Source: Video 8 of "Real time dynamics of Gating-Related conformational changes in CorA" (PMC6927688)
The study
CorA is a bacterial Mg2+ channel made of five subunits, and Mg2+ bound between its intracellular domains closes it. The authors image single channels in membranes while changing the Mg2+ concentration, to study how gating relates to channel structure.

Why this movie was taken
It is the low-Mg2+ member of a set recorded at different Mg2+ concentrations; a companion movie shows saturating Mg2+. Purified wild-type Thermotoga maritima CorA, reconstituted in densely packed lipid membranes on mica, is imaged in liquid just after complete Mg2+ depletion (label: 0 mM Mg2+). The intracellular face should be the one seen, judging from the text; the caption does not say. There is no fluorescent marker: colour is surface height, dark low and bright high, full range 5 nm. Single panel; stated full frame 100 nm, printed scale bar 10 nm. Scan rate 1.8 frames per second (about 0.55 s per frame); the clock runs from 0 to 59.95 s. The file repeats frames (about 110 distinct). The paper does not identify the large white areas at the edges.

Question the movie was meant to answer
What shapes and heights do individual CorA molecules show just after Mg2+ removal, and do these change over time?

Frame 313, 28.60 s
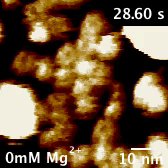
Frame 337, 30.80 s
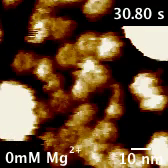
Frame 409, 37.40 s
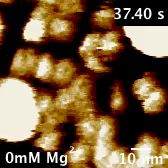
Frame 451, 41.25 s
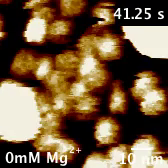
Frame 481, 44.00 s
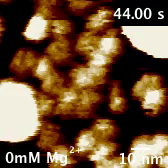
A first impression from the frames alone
A tall-low-tall group is lost at the field-wide break, then reappears at almost the same place and geometry. Seen: at 30.80-35.75 s a tall channel, a low channel to its lower right and a second tall peak to its lower left form a stable group. It is gone at 37.40-40.70 s. At 41.25 and 42.90 s a very similar tall-low-tall group stands at nearly the same site. A tall channel is again near that site at 52.80-53.35, 56.10 and 58.30 s. Inference: random diffusion in a crowd should not favour one spot and one geometry. A fixed pinning site (mica defect or lipid patch), a preferred contact angle between pentamers, or local conditions favouring the tall form could do so. The notes treat the cluster as reshuffling and do not describe this return.

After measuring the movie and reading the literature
Tall channel lingers while its neighbours rearrange
In a crowded patch of magnesium channels, a three-peak arrangement repeatedly breaks up and re-forms in one place while a tall peak is always found within a few nanometres; sticky, crowded molecules held in a pocket can largely account for this.

The question is whether three neighbouring CorA channels, tall, low and tall, disperse and then rebuild themselves in one place, as if something favoured that spot.

What decides the cause could not be fully tested. Molecules carry no label, so identity through the break is unknown, and my check of whether the tall channel is truly fixed came out against it: during the break its peak wanders by 2.5-4.5 px (SD), while two fixed tall channels move by 0.7-1.6 px.

The recurrence itself is seen. Matching every distinct frame to the group's mean image shows it assembling at 17-18 s, holding with one gap to 36.3 s, and returning after both long losses. Correlation restricted to bright interior pixels follows the same course, and drift is at most one pixel. The tall-to-tall direction returns to within a few degrees, but in the last return the "low" member has become high, so that return is incomplete.

"Lost" is also too strong. A peak above 4 nm lies within six pixels of the upper tall site in 110 of 110 frames, which only 0.6% of central pixels match. Over the eight break frames alone, however, 22% of central pixels do as well. A tall channel therefore lingers near the site over the movie; that it is the same one is inference.

Is this more than crowding? Plain hard discs at matched coverage gave 0 returns of 6 losses and too even a map, though six is few. Contact attraction gave 12 of 45, stronger attraction 31 of 59 and 44 of 99, and weak pins 7 of 26, against 16 of 20 at the same edge in the movie. No model fits everything; cohesion and pinning are not separated. The contrast with the rest of the movie (3 of 14) weakens to 15 of 23 against 19 of 21 at a looser cut-off. All counts use overlapping templates.

Arrangements return after loss in Video 5 (54 of 78) and Video 4 (29 of 45), but seldom in Video 7 at 10 mM (1 of 14, most never lost). Returns are therefore not peculiar to this group.

The break coincides with changes in distant regions and growth of the left white blob; its cause is unresolved.

The figures and passages seen do not analyse lateral recurrence. The nearest opened work, on FocA clusters, already reports stable clusters that rearrange, with preferred contact angles.

Conclusion: a true but ordinary recurrence at one site in one movie, probably a tall channel held loosely among sticky neighbours. A pinning site remains possible; a preferred pentamer angle or tall-promoting spot is not shown.

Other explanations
1. Fixed pinning site capturing the same or different molecules: about 30%, partly overlapping. For: extreme occupancy. Against: the peak wanders 2-3 nm in the break; three weak model pins gave 7 of 26 returns, no better than cohesion. Strong pins were not simulated.
2. Preferred contact angle between pentamers: about 10%. For: vector at 106-110 deg whenever present. Against: subunits unresolved in tall forms, walls and fixed neighbours also set the angle, low member not located. Untested.
3. Local conditions favouring the tall form: about 10%. For: the site is nearly always tall. Against: mean dwell times of tens of seconds in the paper let one tall channel last much of the movie. Untested.
4. Free hard-disc chance: about 5%. Against: 0 of 6 returns and too flat a map; only 6 stable templates formed, so weak.
5. Drift, tip or stage artefact: about 5%. For: at 36.85 s the left channel and centre-left rank 1 of 109 in frame difference and the left blob's edge grows from 31.3 to about 37 px. Against: the upper-right blob hardly widens (33.1 to 34.2 px), drift is at most 1 px, and the pattern returns while the left blob stays wide.

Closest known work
PMC12412613 (nearest; opened, passages): HS-AFM of pentameric FocA clusters that stay overall stable while molecules associate, dissociate and rearrange, with preferred tip-to-tip angles and lipid-tuned cohesion. Differs: other protein, no height switching, and no return of one named group to one site in the passages read. Left as new: only that one such recurrence, with a tall peak nearby throughout, occurs in one CorA movie.
PMC6927688 (source; opened): same movie, slow crowded channels and contacts noted; recurrence not analysed.
PMC6054660, PMC3623704 (search abstracts only): simulations of membrane-protein clustering and crowded mobility; no HS-AFM.
PMC5034309 (search abstract only): MloK1 height switching; no lateral recurrence mentioned.

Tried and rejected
Drift as cause: rejected.
Void outline as sole cause of the match: rejected by interior-only correlation.
Claim that the tall channel "stays put": narrowed, since its peak wanders in the break.
Tip broadening: not supported, only the left blob clearly grows.
Left channel's height against group loss: r = -0.44 after 36.5 s, circular-shift p below resolution, but r = -0.18, p = 0.79 before; post hoc, not claimed.
First simulation: too dilute (0.25-0.31 against 0.67), replaced. In it, discs at 0.84 frame-to-frame r returned 23 of 336.
Slow movers without adhesion: 3 of 51.
Return counts by non-overlapping patches at 0.8: 7 of 7 lost templates return at the edge (2 patches), 0 of 1 elsewhere; too few to use.

